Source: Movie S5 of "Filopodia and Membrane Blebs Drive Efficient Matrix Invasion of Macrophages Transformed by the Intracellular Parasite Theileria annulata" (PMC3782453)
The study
The authors embed bovine macrophages infected and transformed by the intracellular parasite Theileria annulata (line TaH12810) in 3D gels. They use live and fixed-cell microscopy to describe how the cells change shape and move, and where actin and associated proteins are located.

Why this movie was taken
It is one of two close-up movies (with Movie S6) used to compare the shape of cells that move through matrigel in different ways. The cells are in growth factor-reduced matrigel, about 24 h after seeding; no inhibitor or drug treatment is mentioned. Single panel, grey-scale transmitted light (the caption does not say whether DIC or phase contrast), with no fluorescent marker. The printed clock runs from 1 to 55 min. The caption gives 15 s intervals, but the number of distinct frames in the file suggests a shorter step, so the exact interval is unsure. Scale bar 10 µm.

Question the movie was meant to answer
What does the surface of an infected cell do over time inside matrigel, what kinds of protrusion does it make and where, and does the cell change shape or position?

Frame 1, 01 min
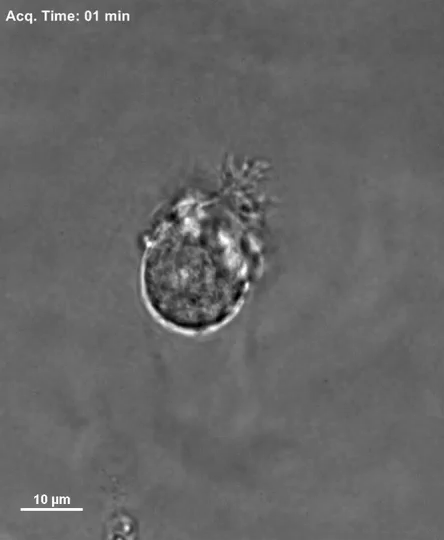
The cell is a bovine macrophage kept proliferating and invasive by a Theileria annulata schizont that lives free in its cytoplasm; from other work, the parasite hijacks host signalling such as NF-κB and JNK. Matrigel surrounds the cell with a laminin- and collagen IV-rich mesh, so to move it must squeeze through, pull on or digest the matrix. Actin polymerisation can push out thin, branched or sheet-like protrusions, whereas myosin-driven cortical pressure can inflate rounded blebs. The movie asks which of these the surface uses, where, and whether they carry the cell forward.

At the start the macrophage is rounded yet clearly polarised. Its body, about 17 µm wide, has a smooth, convex edge around one half, which suggests a cortex under tension with little protrusive activity. The opposite half is irregular, and from one side of it a tuft of fine, branching processes reaches roughly 6–8 µm into the gel, probably actin-supported and probing or gripping matrix. Small rounded bumps on the flanks could be blebs or folds seen end-on. The granular interior does not let me separate nucleus from schizont. The tufted pole may be the front, but one frame cannot show direction or movement.

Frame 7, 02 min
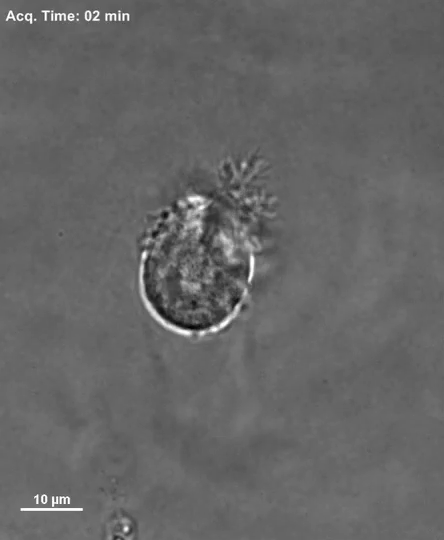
The macrophage is remodelling the surface of its irregular half within about a minute while its body stays put: the smooth pole has not shifted measurably against the gel. On the flank below the tuft, the rounded bumps change shape, one briefly bulges about 2 µm outward, and then most of this relief is gone, leaving a smooth, taut edge that reaches further toward the tuft. That speed fits blebs, in which pressure lifts membrane off the cortex until actin and myosin reassemble beneath it and pull it back, although a fold moving out of focus could look the same.

The branched tuft behaves differently. It stays at the same site, but its individual twigs rearrange and its side nearer the flank fans slightly farther into the matrix. Continued actin turnover within a stable protrusive zone probably explains this. The tuft may be gripping the matrigel, but no forward pull on the body is visible yet.

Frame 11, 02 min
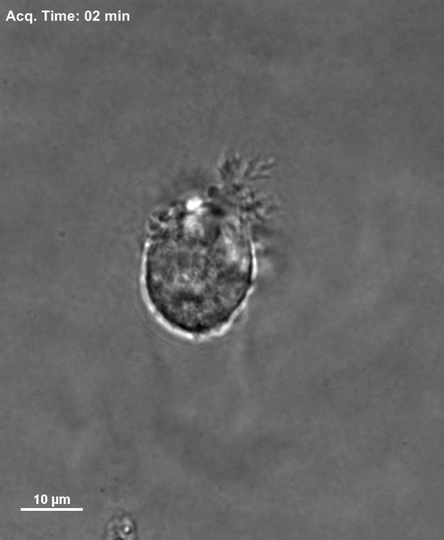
The macrophage keeps its polarity, with surface activity concentrated in the irregular half, and rearranges that half without travelling. On the shoulder opposite the tuft, a row of small bumps gives way to a compact cluster of rounded lobes about 1–2 µm across. They could be small blebs or folds of slack membrane; without an actin or membrane marker I cannot tell. A small knob also appears at the base of the tuft. On the tuft's flank, the notch and its neighbouring bump smooth out, as they would if the cortex regained tension there. Only tiny bumps interrupt the smooth half.

The tuft persists at its original site while its outer twigs regroup into straighter, splayed processes, supporting the idea of a stable protrusive zone with ongoing actin turnover. The smooth pole lies only about half a micrometre farther from the tuft, and its rim has broadened as if focus shifted, so I would not call this movement or recoil. There is still no sign that the tuft pulls the body forward.

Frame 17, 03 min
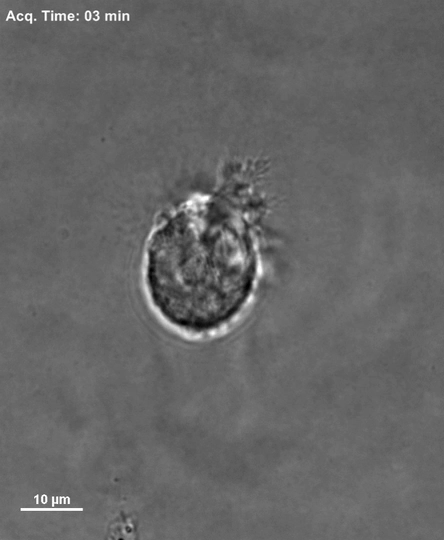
The macrophage makes and removes small rounded protrusions in under a minute. The lobed cluster on the shoulder opposite the tuft disappears, and a single shallow bulge, about 1.5 µm high, appears slightly farther down that flank. A dome about 3 µm wide also rises beside the tuft's base. By the end both are gone, leaving a flattened edge and one small bleb-like bump back on the shoulder. These smooth, short-lived shapes favour blebbing, probably as actomyosin pressure lifts weakly attached membrane and a rebuilt cortex draws it back, though focus changes may contribute.

Small bumps also come and go low on the tuft-side flank, so bleb-like activity is not restricted to the irregular half.

The tuft outlasts the bulges at its original site, its twigs now drawn closer together, consistent with a separate actin-supported structure. The body has not advanced, so neither kind of protrusion is yet producing visible locomotion.

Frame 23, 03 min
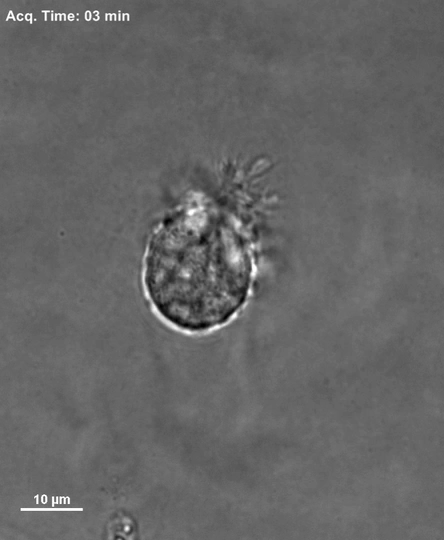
The macrophage raises another round of rounded protrusions along the shoulder opposite the tuft. The single bump there gives way to a row of separate bumps: a smooth dome about 2–3 µm wide beside the tuft's base, a smaller lobe next to it and a knob farther down the flank. The dome forms where one rose and vanished earlier, so this patch of membrane may be weakly anchored to its cortex and yield repeatedly to actomyosin pressure.

By the end these bumps are no longer distinct. Retraction is possible, but the focal plane shifted at the same step, so I cannot count this as bleb retraction.

The tuft keeps its site while its processes look longer and more splayed, including a looped, paddle-like one about 4 µm long. Actin-driven extension could produce this, though the new plane may simply reveal other twigs. The smooth pole has not moved beyond the focus-related thinning of its rim, so the cell still shows no locomotion.

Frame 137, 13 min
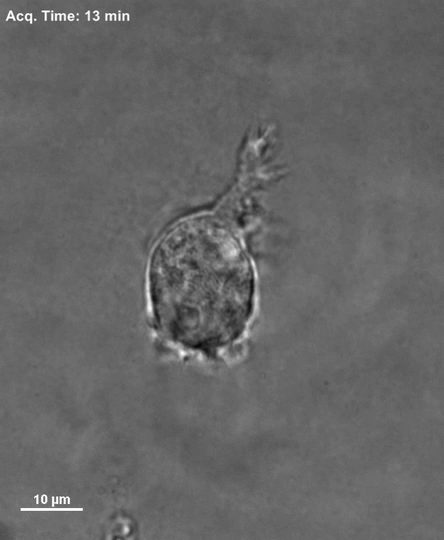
The macrophage has changed from a rounded cell with a short tuft into an elongated one with a single stalked protrusion, and its body has slid backward, away from the tuft. At about 8–9 min a broad, clear lobe, roughly 9 µm long and 3 µm deep, swelled from the rear on the tuft side and within about a minute filled with granular cytoplasm. This fits a large bleb, probably driven by actomyosin pressure. Elsewhere blebs typically retract over 1–2 min (PMC4632591); this one was instead absorbed into a new rear. By 11 min the rear lay about 4 µm farther back and the front edge of the body had withdrawn about 1–2 µm.

The tuft did not follow. It became a narrow process about 15 µm long, partly because the body backed off and partly because its tip reached roughly 5 µm deeper into the matrigel, probably by actin polymerisation with adhesion holding the stalk.

The rear now occupies space between two faint parallel lines in the gel, about 15 µm apart, that were present from the start; a ready-made channel could have eased this backward flow.

Lobes 1–3 µm across now crowd that formerly smooth pole, while the shoulder that kept bulging is taut.

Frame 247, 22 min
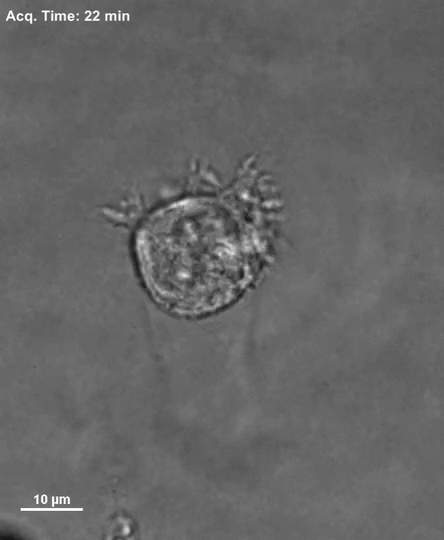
The macrophage has reversed its backward slide and shifted its body through the matrigel toward the tufted side. The trailing pole, lobed at 13 min, has come forward about 6–7 µm and rounded up, while the leading edge of the body gained only about 2–3 µm, so the cell has shortened and widened. The rear moved steadily from about 13 min rather than in one jump, probably because actomyosin contracted it while the front held the matrix. Much of this recovers the ground lost earlier: the rear ends only about 2–3 µm ahead of where it began.

The long stalk is gone and its tip has drawn back about 5 µm, so it shortened as the body approached. From about 17 min new branched tufts arose at the middle of the front and on the once-smooth shoulder, so three sites now protrude, which argues against one fixed protrusive zone. As the rear advanced its lobes gave way to fine, branched spikes. Over the last two minutes these disappear and a bulge rises on the tuft-side flank before giving way to irregular lobes.

The faint paired lines remain behind the rear. They were there before this advance, so it did not lay them down as retraction fibres; strained matrix or the walls of an older channel fit better.

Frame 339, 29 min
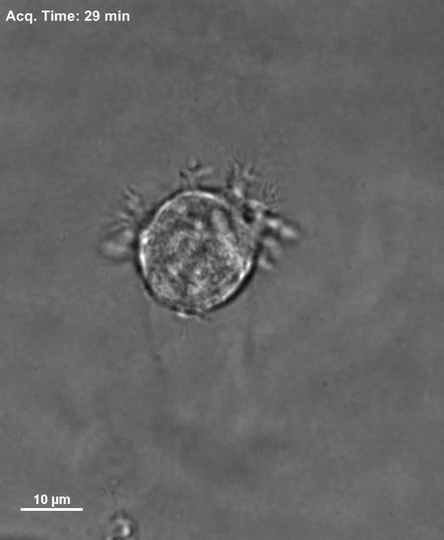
The macrophage has paused after its step. It rounds up to about 19–20 µm across, and its front and rear each lie less than 1 µm from where they were at 22 min. The irregular lobes on the tuft-side flank have given way to a smoother edge, as if cortical tension had evened out and blebbing had subsided.

Branched protrusions persist at all three sites. The one on the once-smooth shoulder now fans farther down its flank, and separate processes about 4–7 µm long splay from the opposite flank, while the rear carries only tiny spikes. Actin turnover probably sustains these arrays, so protrusion alone does not move the body; opposing grips on the matrix might even hold it still. The paddle-like processes appear together with a focus change, so they need not be new.

The faint lines behind the rear remain in place, about 15 µm apart, slightly less than the width of the rounded cell. Their stability favours channel walls or remodelled matrix, though it doesn't settle it.

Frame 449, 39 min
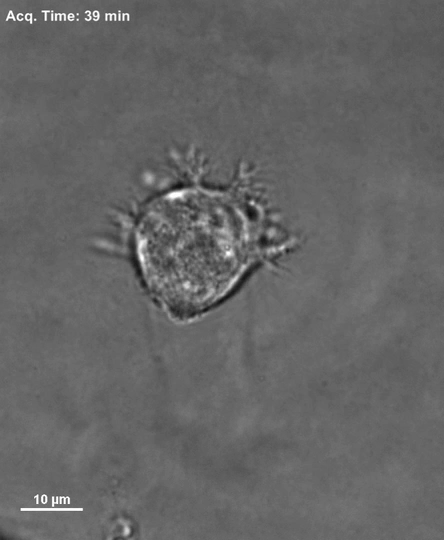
The macrophage is still paused, but its anchored protrusions now seem to bear load. It has changed from a near-circle into an angular, shield-like shape without net travel: front and rear each lie only about 1 µm farther out than at 29 min. Its corners sit at the bases of the protrusions, and the edge runs nearly straight from the rear to one flank array and dips slightly between the front tufts. A cortex pulled taut between adhesion points would take this shape, which supports opposing grips holding the cell in place, though traction itself cannot be seen.

The lead among the protrusions has changed hands. The tuft on the original side was the longer at 31–32 min, but the mid-front tuft has since lengthened from about 5 to 7 µm and now reaches farthest, probably through actin polymerisation. One flank also carries a straighter spike of similar length. Within the last two minutes the rear narrows from a rounded end to a blunt point, perhaps from uneven contraction or a remaining attachment. A lobed cluster near the rear and a round-tipped front process disappear as focus shifts, so I cannot call either retraction. The faint lines behind the cell persist.

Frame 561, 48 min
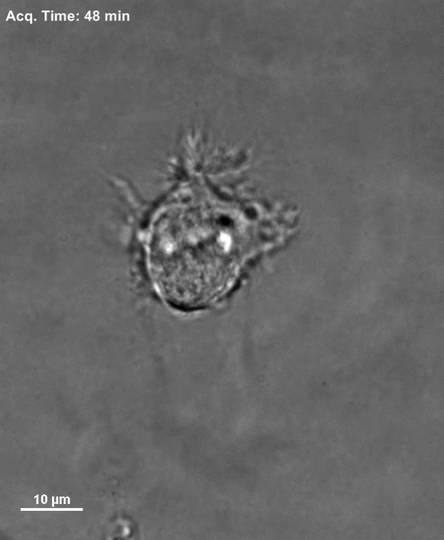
The macrophage is concentrating its protrusive activity at the front and flanks while its body stays nearly in place. The body tapers into a short neck leading to the front tuft, whose tip reaches about 3 µm deeper into the matrigel than at 39 min, probably through actin polymerisation. One flank array has become a wedge-shaped, lacy extension, while the other now carries a long process angled forward.

The rear lies only about 1 µm farther forward. It stayed sharply pointed until about 43–44 min, then broadened and rounded gradually to 48 min as it edged forward. Slow release of a rear attachment, or more even cortical contraction, could explain that; a full step like the earlier one has not followed. A knob about 1–2 µm across on the rear flank fits a brief bleb, though focus shifts as it disappears.

Large refractile bodies now lie in a row across the cell. One was visible at 40–41 min; several stand out by about 42 min and persist through every focus change since, so they have formed or moved into view within these minutes. They may be vacuoles, but without a marker I cannot identify them.

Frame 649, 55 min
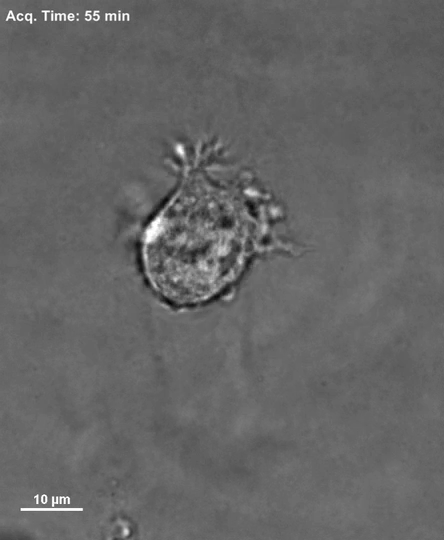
The macrophage ends the movie without a second step, but it has narrowed the region where it protrudes. The rear has crept only about 1 µm forward since 48 min. The front tuft held its reach until about 52 min and its tip now sits about 1 µm farther back, so the earlier tip advance did not carry the body with it.

The long forward-angled process on one flank is missing by 53 min and does not reappear through several focus changes. Retraction is therefore likely, although a blurred patch shows that something remains there out of plane. That flank now runs taut to the neck, giving a teardrop outline, as expected if cortical tension pulls against a gripping front. A thin trailing process near the rear, seen at about 49–50 min, is also gone.

The opposite flank has turned its lacy wedge into crowded knobs and a thin, probably actin-supported spike about 8–9 µm long. A bump of 1–2 µm on the rear flank fits a small bleb.

The large refractile bodies faded into diffuse mottling at about 52–53 min, at every focal plane sampled, having lasted about ten minutes. That transience suits vacuoles or a rearrangement of the cell's contents, but proves neither. Overall, protrusions remodel within minutes, whereas the body made one slow backward-and-forward excursion.

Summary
The Theileria-infected macrophage gripped and probed the matrigel with branched processes, probably actin-driven, while its cortex, probably under actomyosin tension, set the body's shape. At 1–3 min it was rounded, with one tuft and changing rounded bumps. At 8–9 min a broad clear lobe swelled from the rear and filled with granular cytoplasm; by 11 min the rear lay about 4 µm farther back, the body's front edge had withdrawn about 1–2 µm, and the tuft was drawn into a stalk that reached about 15 µm by 13 min. From about 13 to 22 min the rear came steadily forward by 6–7 µm, the stalk shortened and new tufts arose along the front. Later the cell carried protrusions at the front and both flanks, became shield-shaped at 39 min and ended teardrop-shaped at 55 min.

After 22 min it barely travelled: the rear sagged back about 1 µm to 41–43 min, then crept forward 2–3 µm. Over the movie the rear's net advance was only about 4 µm. Neither actin nor myosin was labelled here. In another infected cell filmed in this study, Lifeact concentrates in a similar stalked tuft and is weak around the body, which supports the actin reading but not the myosin one.

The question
The movie answers this partly. It clearly shows sustained branched, spiky processes at the front and flanks (1, 13, 39 and 55 min), a long stalk at 13 min, fine spikes at the rear at 14–20 min, and change from round to elongated, angular and teardrop shapes. Position changed modestly: backward at 8–11 min, forward at 13–22 min.

Blebbing is less certain. Small lobes appear on the shoulder at 1–3 min, at the rear at 13 min and singly on the rear flank at 55 min, but focus cycles about every two minutes, so I trust their presence more than their rapid coming and going. The large lobe at 8–9 min is firmer, because the rear stayed displaced through several focus cycles. Which protrusion moved the body remains unproven.

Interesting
First, faint paired lines already flank the region behind the cell at 1 min, about 15 µm apart, and stay unchanged to the end. The rear swelled back into the space between them. They may mark a channel the macrophage made earlier; another infected cell in this study also has faint lines behind it. I am confident they are stable, less so of their origin. Labelled laminin, a cleavage-sensitive matrix probe and protease inhibitors would test this.

Second, the body flowed backward through a bleb-like lobe while the tuft advanced the other way, so the two protrusion types acted at opposite poles. Confidence in the movement is high, in the pressure mechanism low, from one event. Lifeact and myosin light-chain imaging, with ROCK inhibition, would help.

Third, the leading protrusion moved from the original tuft's side to near the middle of the front after about 32 min, and rival arrays arose on the flanks. Competing grips could limit travel. I am confident of the new sites, not of their pulling. Traction microscopy with beads, and laser cutting of single arrays, would test it.

